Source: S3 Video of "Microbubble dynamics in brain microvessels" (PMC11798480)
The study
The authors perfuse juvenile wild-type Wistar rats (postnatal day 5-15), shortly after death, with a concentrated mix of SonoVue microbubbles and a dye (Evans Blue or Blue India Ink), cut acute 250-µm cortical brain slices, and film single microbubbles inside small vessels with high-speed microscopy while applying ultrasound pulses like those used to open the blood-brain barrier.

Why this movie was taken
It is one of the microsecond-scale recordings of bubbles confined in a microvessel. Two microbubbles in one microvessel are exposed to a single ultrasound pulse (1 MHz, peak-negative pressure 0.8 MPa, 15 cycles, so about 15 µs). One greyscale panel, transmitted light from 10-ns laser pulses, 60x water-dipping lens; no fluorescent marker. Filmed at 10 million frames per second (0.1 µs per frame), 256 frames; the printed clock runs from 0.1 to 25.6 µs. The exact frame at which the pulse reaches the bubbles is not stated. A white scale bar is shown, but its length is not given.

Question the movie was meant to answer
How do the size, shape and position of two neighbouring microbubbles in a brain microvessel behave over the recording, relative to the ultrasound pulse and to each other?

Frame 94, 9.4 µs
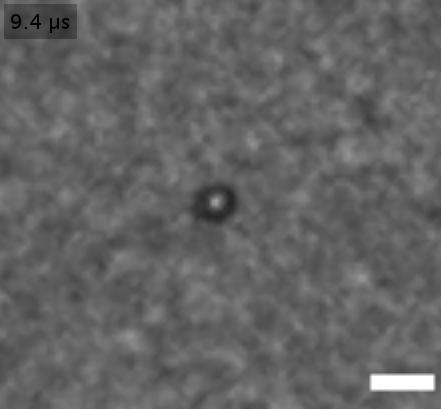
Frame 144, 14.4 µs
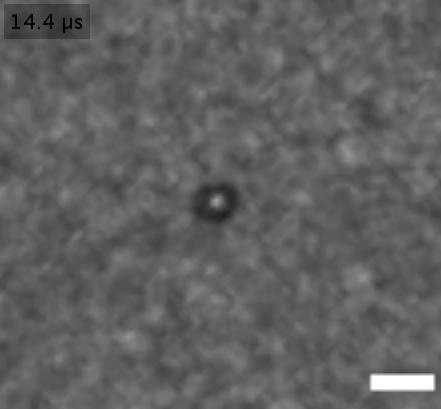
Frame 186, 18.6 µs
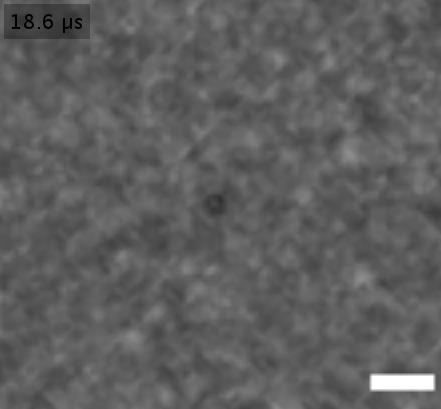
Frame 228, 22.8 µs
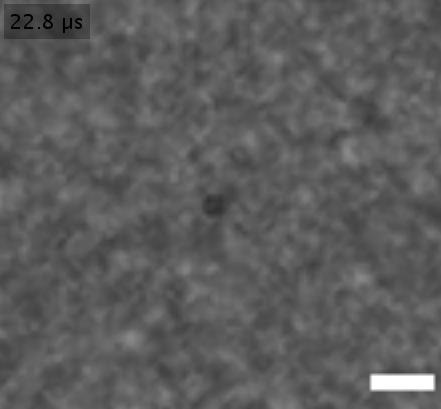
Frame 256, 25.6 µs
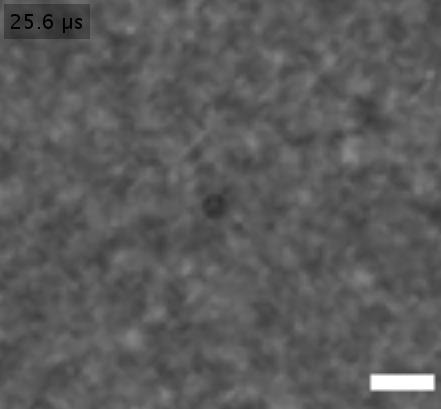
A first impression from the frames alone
The bubble may slowly regrow, darken and creep sideways after the pulse. Seen: just after the pulse (frames 175-186) the core is a faint small ring with a paler centre. From frame 190 it is a more uniform dark disc, and by frames 234-256 it looks broader and darker than at frame 190. In the kymograph the lower edge of the dark band also drifts slightly outward. The centre appears to shift slightly in one direction across the old common line, close to the resolution limit. The notes treated this period as steady apart from the beat. Established: diffusion over a few microseconds reaches only a small fraction of a micrometre, so ordinary gas uptake should be small. Inference: lipid respreading could lower surface tension and let compressed gas re-expand. Slow wall relaxation, residual flow, reuptake of unresolved fragments or motion out of focus could do the same. If surface tension is involved, the small size after the pulse need not all be lost gas.

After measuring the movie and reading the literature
Bubble does not regrow after the ultrasound pulse
In this movie, once the fading laser and a small leftover one-per-microsecond wobble are allowed for, the merged bubble keeps the same size and darkness for the last 7 microseconds, and its sideways shift is no larger than that of still tissue spots.

After two bubbles merge in a brain capillary and the ultrasound stops, one small bubble remains. The first reader thought it regrew, darkened and crept sideways, perhaps because its lipid coat respread. The test that would settle this, a focus series or a longer recording, is not available. The tests that can be run do not support regrowth: 0 of 3 bubbles measured (S1, S2, S3) grew after the pulse.

The darkening on screen is real but shared. The whole picture dims from 106.6 to 90.5, and core and tissue dim together, their ratio staying at 0.68-0.69. With brightness normalised and the 1 MHz beat fitted, darkness changes by -1.7 ± 3.3 on 212 and radius by +0.01 ± 0.03 µm on about 2.2 µm. Added growth of 6% is recovered; 3% is at the limit, so smaller growth is not excluded.

The impression of broadening comes from frame choice. Frame 190 is near a beat minimum (196) and frame 256 near a maximum (239); frame 241 is back to 203. A weak pressure tail measured after a longer pulse could drive this beat, which is inference. The change from ring to disc is mostly over by frame 190.

The creep is not established here. It is -0.01 ± 0.03 µm across the old common line and 0.07 ± 0.03 µm along it, and 20 static tissue spots scatter by about as much (0.04-0.05 µm, largest 0.10). Against my reading, the along-line shift from frame 176 reaches 0.105 ± 0.031 µm, and the centre darkens slightly while the rim lightens. A very small motion or focus change remains possible.

In 2 of 3 movies the bubble does move after the pulse: -0.25 ± 0.02 µm in S1 and -0.20 ± 0.03 µm in S2, beyond all 20 static spots in each. Both ended right of where they began, by 1.2 and 2.5 µm, so this is a partial return. Wall recoil or residual flow is untested as the cause, and the direction of sound in these images is not stated, though the setup drawing places the transducer at left. Hydrogel experiments show similar recoil over milliseconds.

The source paper describes only the merging; its Fig 2C streak already shows a steady band after the pulse. The finding is best filed as an artefact of dimming and frame choice. Only the small return seen in the sister movies merits a follow-up.

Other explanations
1. True re-expansion (lipid respreading, gas uptake): predicts rising radius and darkness. 0 of 3 bubbles show it; in S1 a wider window even gives a fall in radius from 19.6 px (186-195) to 18.9 (246-255), and S2 goes 13.5 to 13.5. Growth of 3% or less cannot be excluded. About 4%.
2. Slow defocus: would fill the centre at constant size. The S3 effect is small. S2 centre darkens by -0.088 ± 0.009 at a fixed spot, but only 0.70 to 0.66 with noise when the spot follows the bubble. No focus series. About 10% as a minor contributor.
3. Recoil moving the bubble back: S1 -0.25 ± 0.02 and S2 -0.20 ± 0.03 µm in x, each larger than all 20 static spots in its own movie (largest 0.17 and 0.10); block-to-block patch matching drifts the same way. S3 fails this test. About 25% that a real recoil hides in S3.
4. Reuptake of fragments: none resolved, no size rise. About 1%.

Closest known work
Nearest: PMC11798480 (source, opened). Same movie; Fig 2C already shows the bubble steady after the pulse. Differs: no trend analysis.
PMC7605868 (opened, passages): bubbles pushed into hydrogel by 10-ms, 1 MHz pulses relax back, typically in 1-2 ms. Same kind of recoil as S1 and S2; differs in gel, pulse length and timescale. It warns that for very small deformations gel elasticity, bubble deformation and streaming cannot be told apart. What is left as new is only a microsecond-scale return in brain microvessels in 2 of 3 movies.
PMC5501608 (opened, passages): lipid coating hot spots, some persisting after ultrasound; discusses acoustic deflation; no regrowth in the passages read.
PMC10945333 (opened by keyword; no match for recoil, relaxation or coalescence).
Five title and abstract searches found no paper on microsecond regrowth; the search covers only open papers.

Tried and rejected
Disc-edge fit per frame: radius and contrast trade off (radius 2.5 to 14 px), replaced by threshold area and integrated darkness. Field drift: blocks move at most about 0.15 px in S3. Kymograph lower edge: raw +2.2 ± 1.3 px, +0.8 ± 0.4 px once dimming is removed, with the upper edge also +0.8 ± 0.2 px, so a shift of about 0.1 µm and not broadening. Creep in S3 as real: within static-spot scatter. Fixed-spot centre brightness in S2: partly confounded by motion. First script failed on a function argument and was rerun.

